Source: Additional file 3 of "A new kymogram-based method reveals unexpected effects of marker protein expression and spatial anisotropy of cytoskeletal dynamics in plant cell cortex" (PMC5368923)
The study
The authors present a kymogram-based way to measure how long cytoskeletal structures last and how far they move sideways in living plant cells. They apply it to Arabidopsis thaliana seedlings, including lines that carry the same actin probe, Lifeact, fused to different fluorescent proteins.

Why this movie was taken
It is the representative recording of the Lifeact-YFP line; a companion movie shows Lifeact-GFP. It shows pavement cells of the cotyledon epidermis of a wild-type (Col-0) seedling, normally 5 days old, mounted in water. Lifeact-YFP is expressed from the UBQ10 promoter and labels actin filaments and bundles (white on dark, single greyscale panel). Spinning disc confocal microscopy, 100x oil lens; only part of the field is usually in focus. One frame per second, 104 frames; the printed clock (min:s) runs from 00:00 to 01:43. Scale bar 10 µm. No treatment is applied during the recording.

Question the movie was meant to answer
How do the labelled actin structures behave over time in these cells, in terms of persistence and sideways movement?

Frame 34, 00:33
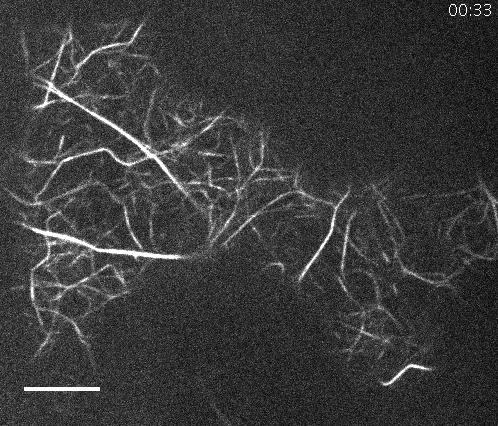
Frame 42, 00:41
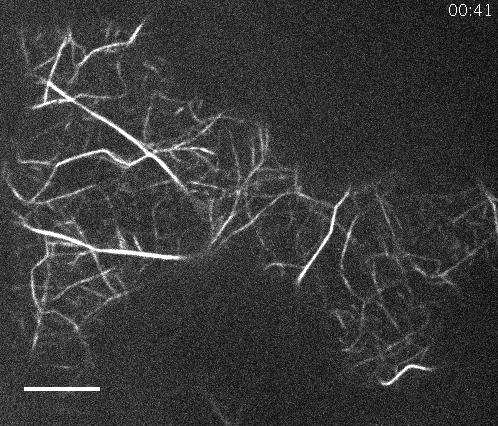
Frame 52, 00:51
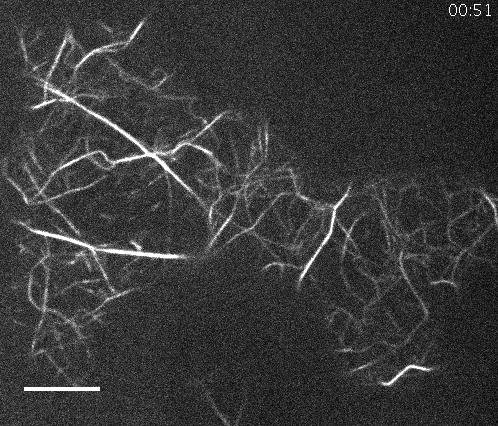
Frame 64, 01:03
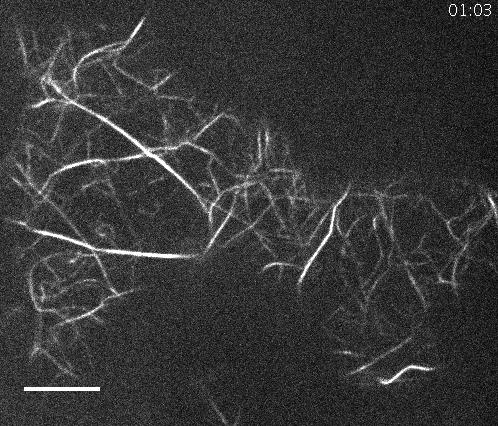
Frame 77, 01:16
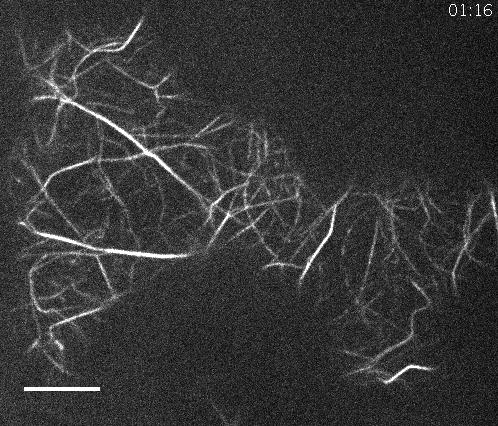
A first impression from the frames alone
A complete, even actin ring appears faster than one growing filament could readily make it. The frames show a fragment under 2 µm long at 00:52, a crescent at 00:54 and a closed, evenly bright ring about 2 µm across at 00:55, still even at 00:58. The circumference is roughly 6 µm, so several micrometres of outline appear in one or two seconds. Published barbed-end growth in Arabidopsis epidermis is about 2 µm per second, so single-filament growth is strained. I infer a pre-existing ring entering focus, several filaments assembling together on a round surface, or a long filament coiling up. Even brightness argues against a loosely overlapping coil.

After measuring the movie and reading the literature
Small drifting actin ring, origin unresolved
In one surface cell of a plant seedling leaf, a small closed actin ring drifts, blurs and sharpens, most likely because actin outlines a small moving body, and its quick appearance does not require unusually fast filament growth.

What could decide the origin of this ring is missing: no z-stack, no organelle marker, nothing faster than one frame per second, and the shape test conflicted between models. The conclusions below concern one measured event in one cell.

The ring is real. In 3 of 4 consecutive frames (00:55, 00:57, 00:58) a closed, even actin outline 1.8 µm across and about 5.7 µm round stands far above noise (flux about 13,000 against a null of ± 425). No repeated frames or focus jump explain it.

The headline, that it appears too fast for one growing filament, fails on its own numbers. The visible fragment is 1.7 µm at 00:52 and 1.4 µm at 00:53. Reaching 5.7 µm at 00:55 needs 1.3-2.2 µm/s, within the published 1.25 to above 3 µm/s. The "crescent" at 00:54 is a fuzzy filled patch.

Nor need appearance mean assembly. Between two sharp rings lies a blurred disc at similar total signal (13,400, 12,000, 13,800). The object drifts, becomes a dim disc from 00:59, and a ring is visible again at 01:06. As the whole field stays sharp, I infer that the object itself moves through the optical section, though blur from movement during exposure is possible. A second ring in the same cell looks similar, by eye only. In the Lifeact-GFP movie no free ring was found; one bundle opens round a similar dark space.

My best reading, about 60%, is a thin actin shell or loop on a small moving body passing through focus. The body is inferred. Pavement-cell plastids are reported to carry actin filaments and autophagosomes associate with actin, but nothing here identifies it.

Several measurements count against an unchanging shell. The 00:53 arc is crisp, flux rises about sixfold in two seconds, it never regains its peak after 00:58 even when the ring is sharp again, and the contour shrinks from 01:12. Ordinary-speed assembly (about 25%) or a free loop (about 10%) remain open.

The source text read and the figures opened (5, 7, 8) do not mention it; Fig. 7 shows this field only at 0 and 30 s. Ten searches found no report of this exact ring. Actin on organelle surfaces is known, so it is a new case of a known kind. A fast z-stack with plastid and membrane markers would settle it.

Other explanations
1. Actin assembling round the outline in frames 54-56, by one or a few filaments: about 25%. For: arc length 1.4, 2.8, 5.7 µm in successive frames, rising flux, at an ordinary 1.3-2.2 µm/s. Against: frame 55 is a filled patch, and disc phases with lower flux recur after the full ring exists. Not excluded at 1 s sampling.
2. A free filament curling into a loop with no body inside: about 10%. For: contour 5.4-6.1 µm while the outline goes from circle to flat ellipse, frames 56-72; looping structures at frames 13-17. Against: no filament of that length is seen in the area beforehand (by eye), no bright overlap (CV 0.12-0.15). No specific overlap test was run.
3. Rigid flat ring merely tilting: unlikely, because the long axis grows from 1.8 to 2.4 µm.
4. Noise, display or splice artefact: under 2%.
5. Unbound probe in thin cytoplasm, or autofluorescence, rimming an organelle: about 3%, not tested; filament-like brightness argues weakly against.

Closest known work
Nearest opened: PMC4911103. Short actin filaments lie on the chloroplast periphery in Arabidopsis, and it cites such filaments on pavement-cell plastids. Same: actin on a round organelle, same cell type. Left as new: at most a small, drifting, complete ring seen at 1 s intervals in unstimulated cotyledon; the link to a plastid is untested.
PMC13280191 (opened): barbed-end growth 1.25 to above 3 µm/s in hypocotyl epidermis; removes the speed argument.
PMC3953408 (opened): circular F-actin bundles in root hairs, tracks for mitochondria; larger bundle loops in another cell type.
PMC6853982 (opened): actin and ARP2/3 at plant autophagosomes, shown as puncta aligned with actin.
PMC5815851 (opened): Lifeact with chloroplasts and stromules; anchoring contacts, no such rings in the passages read.
PMC5932465 (abstract only): actin cages on damaged mitochondria in animal cells.

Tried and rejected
Circular fits on frames 60-65 were unstable (nearby bundle, low signal); their radii and speeds are not used. The blur-versus-arc test sorted its two synthetic controls correctly but split on real frames: arc for 54, arc or spot for 55, blur for 57 and 60. A freer tilted-ring model, run without synthetic controls, reversed frame 55 and conflicted on 57. No verdict rests on shape alone. The ring search gave mostly bundle crossings below its top hits; a check's second-movie part did not finish and was redone in a check. The second ring's flux and focus were not measured, so it counts only as a visual repeat. A check failed on an import.

